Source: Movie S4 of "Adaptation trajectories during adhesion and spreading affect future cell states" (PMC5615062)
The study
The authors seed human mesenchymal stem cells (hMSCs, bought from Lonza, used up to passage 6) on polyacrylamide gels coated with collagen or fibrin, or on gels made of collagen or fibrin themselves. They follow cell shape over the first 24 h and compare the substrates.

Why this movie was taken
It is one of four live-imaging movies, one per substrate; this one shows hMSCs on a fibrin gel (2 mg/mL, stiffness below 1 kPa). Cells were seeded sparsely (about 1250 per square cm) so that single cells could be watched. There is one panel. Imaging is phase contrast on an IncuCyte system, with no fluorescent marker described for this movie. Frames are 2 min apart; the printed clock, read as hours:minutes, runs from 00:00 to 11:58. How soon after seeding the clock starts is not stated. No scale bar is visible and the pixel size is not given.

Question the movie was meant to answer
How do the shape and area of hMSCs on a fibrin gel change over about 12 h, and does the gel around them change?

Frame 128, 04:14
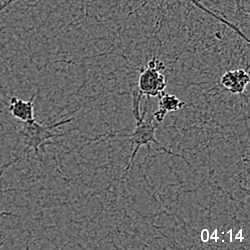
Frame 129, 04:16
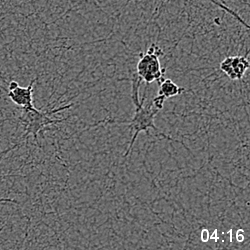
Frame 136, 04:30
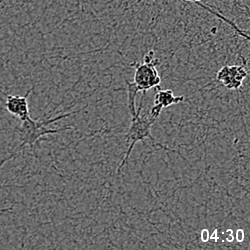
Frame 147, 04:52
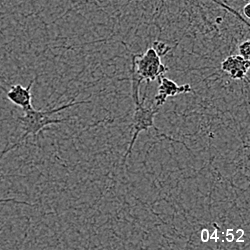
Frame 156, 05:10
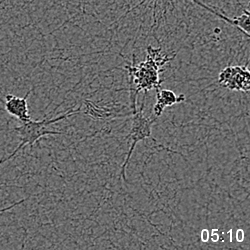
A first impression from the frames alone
Arms change from beaded to smooth as each cell leaves the rounded state. The frames show arms made of knobs in a row. The largest cell's are beaded at 03:04 to 05:28 and straight and smooth by about 06:08. The small cell's stay beaded until about 09:40 and become smooth branches by about 10:14 to 10:34. In both cells smoothing falls close to flattening, although the cells make the change hours apart. It is known that membrane tubes with a weak or contracting actin core can pearl. My inference is that early arms are bleb-like or pearled tethers, later filled by an actin bundle and loaded against fibrin, so bead loss would mark the moment an arm can bear load. The notes mention both arm types but not this shared conversion.

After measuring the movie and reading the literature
Stem cell arms go from knobbly to smooth
In two of four measured human stem cells, one on a fibrin gel and one on a collagen gel, knobbly first arms gave way to straight, steady arms, before or without the cell body flattening; why this happens, and whether it changes how the arms pull, was not tested.

The tests that would decide cause cannot be run here: no movie labels membrane or actin, frames are 2 min apart, and no movie gives force per arm. What can be tested is whether knobs are lost, and when.

They are, clearly, in two of four measured cells. The small cell on fibrin loses the knobs of its outer arm around 9.8 h: its blob index falls from 0.17 to 0.06, and still falls when the number of measured pixels is fixed, while an arm that was smooth throughout does not fall with it. The centre cell in the collagen movie falls from about 0.2 to 0.11 near frame 415 and to 0.06 by the end, against a steady background.

The other two count against a general rule. The large cell on fibrin, half of the original claim, falls early, with no step at 06:08; its inner tuft then climbs back to 0.18-0.19, and its left arms show no clear step. The second collagen cell shows no lasting change. A left cell on fibrin goes from knobs to spikes by eye only. Frame-to-frame stability also fails as a clean marker, because the small arm was fairly stable at several knobby times.

Timing does not follow flattening closely. The small cell smooths while its body is still at high contrast and ends as a compact spindle. The collagen centre cell grows long smooth arms while its body stays compact, though its dark area grows by about a fifth. In these two cells the change goes with arm growth.

The knobs are most simply blebs: they change between frames and resemble those on the body. Blebs expanding along filopodia-like processes are published in invading macrophages. Pearled tubes or vesicles are less likely, not excluded. Nor did I follow one shaft from knobby to smooth; smooth arms may instead grow from knobby stumps.

The load-bearing idea is not supported. In the source paper all cells on collagen and about half on fibrin pull the gel before a visible protrusion. This shows whole cells can pull first; it does not test a single arm. My own gel-movement measurement was inconclusive.

The paper shows knobby and spiky arms in Fig 1b, on different gels, but nothing I read describes the change. I judge it a small new case of familiar bleb-to-protrusion spreading. Fast imaging of membrane, actin and labelled fibrin would decide.

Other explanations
The first two concern consequence and route and can be true together with the best explanation; the others compete with it.
1. First reader: knob loss marks when an arm can bear load. About 10%. Against: the paper finds that all cells on collagen and about half on fibrin deform the gel before the first protrusion and reports stiffening around round cells at 3 h (legend only). That is whole-cell load; load per arm is untested. My gel-movement measurement was inconclusive: residual drift, no positive control.
2. Replacement: new smooth arms grow from knobby stumps and no shaft converts. About 40%. For: forks emerge at 09:42-10:18; thin smooth tips lie beyond knobs in the large cell. I could not follow one shaft throughout, so conversion is not shown.
3. Static pearling of a membrane tube. About 12%. Against: irregular, side-branched, changing knobs. Not excluded without a membrane label.
4. Focus, filtering or passing debris. About 7% as the whole cause. Against: in S3 the background index stayed near 0.22 while the arm index fell to 0.06-0.07. For: the S4 background and smooth rod do wander.
5. Vesicles moving inside arms. About 6%. Not excluded without a label.

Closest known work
Nearest opened: PMC3782453 (passages read). In Theileria-transformed macrophages in Matrigel, blebs expand along existing filopodia-like protrusions from base outward and the swellings are F-actin lined. Same: swellings on thin processes. Different: cell type, 3D invasion, and order (thin process first, bleb later). Left as new: a timed loss of knobs on hMSC arms on fibrin (1 cell) and collagen (1 cell), before or without flattening.
PMC4807848 (passages read): excess surface of rounded cells held in bleb-like protrusions; it cites Erickson and Trinkaus 1976 on microvilli and blebs as surface reserves in spreading (only that title seen). Different: no beaded arms on gels.
PMC2711623 (passages read): hMSCs and fibroblasts deform, stiffen and spread on soft fibrin. No beaded arms in the passages returned.
PMC7018976 (abstract only): theory of beaded membrane nanotubes.
PMC5615062: source paper, opened in part.

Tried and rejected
Claim that both S4 cells convert at flattening: rejected, since the large cell's index partly returned and its arms stay mixed. First tracker drifted off the large cell by about 20 px and was discarded (redone). The first S3 measure could have fallen just because arms lengthened (pixels 132 to 321); the fixed-number repeat kept the fall in the centre cell but showed none lasting in the second cell (0.17 to 0.12, then 0.15; its tracked position also shifted). The contrast fit for the small cell failed (13.8 +/- 5.8 h). Gel movement was inconclusive. Stability as a marker of conversion was downgraded. No search found this change described in hMSCs.

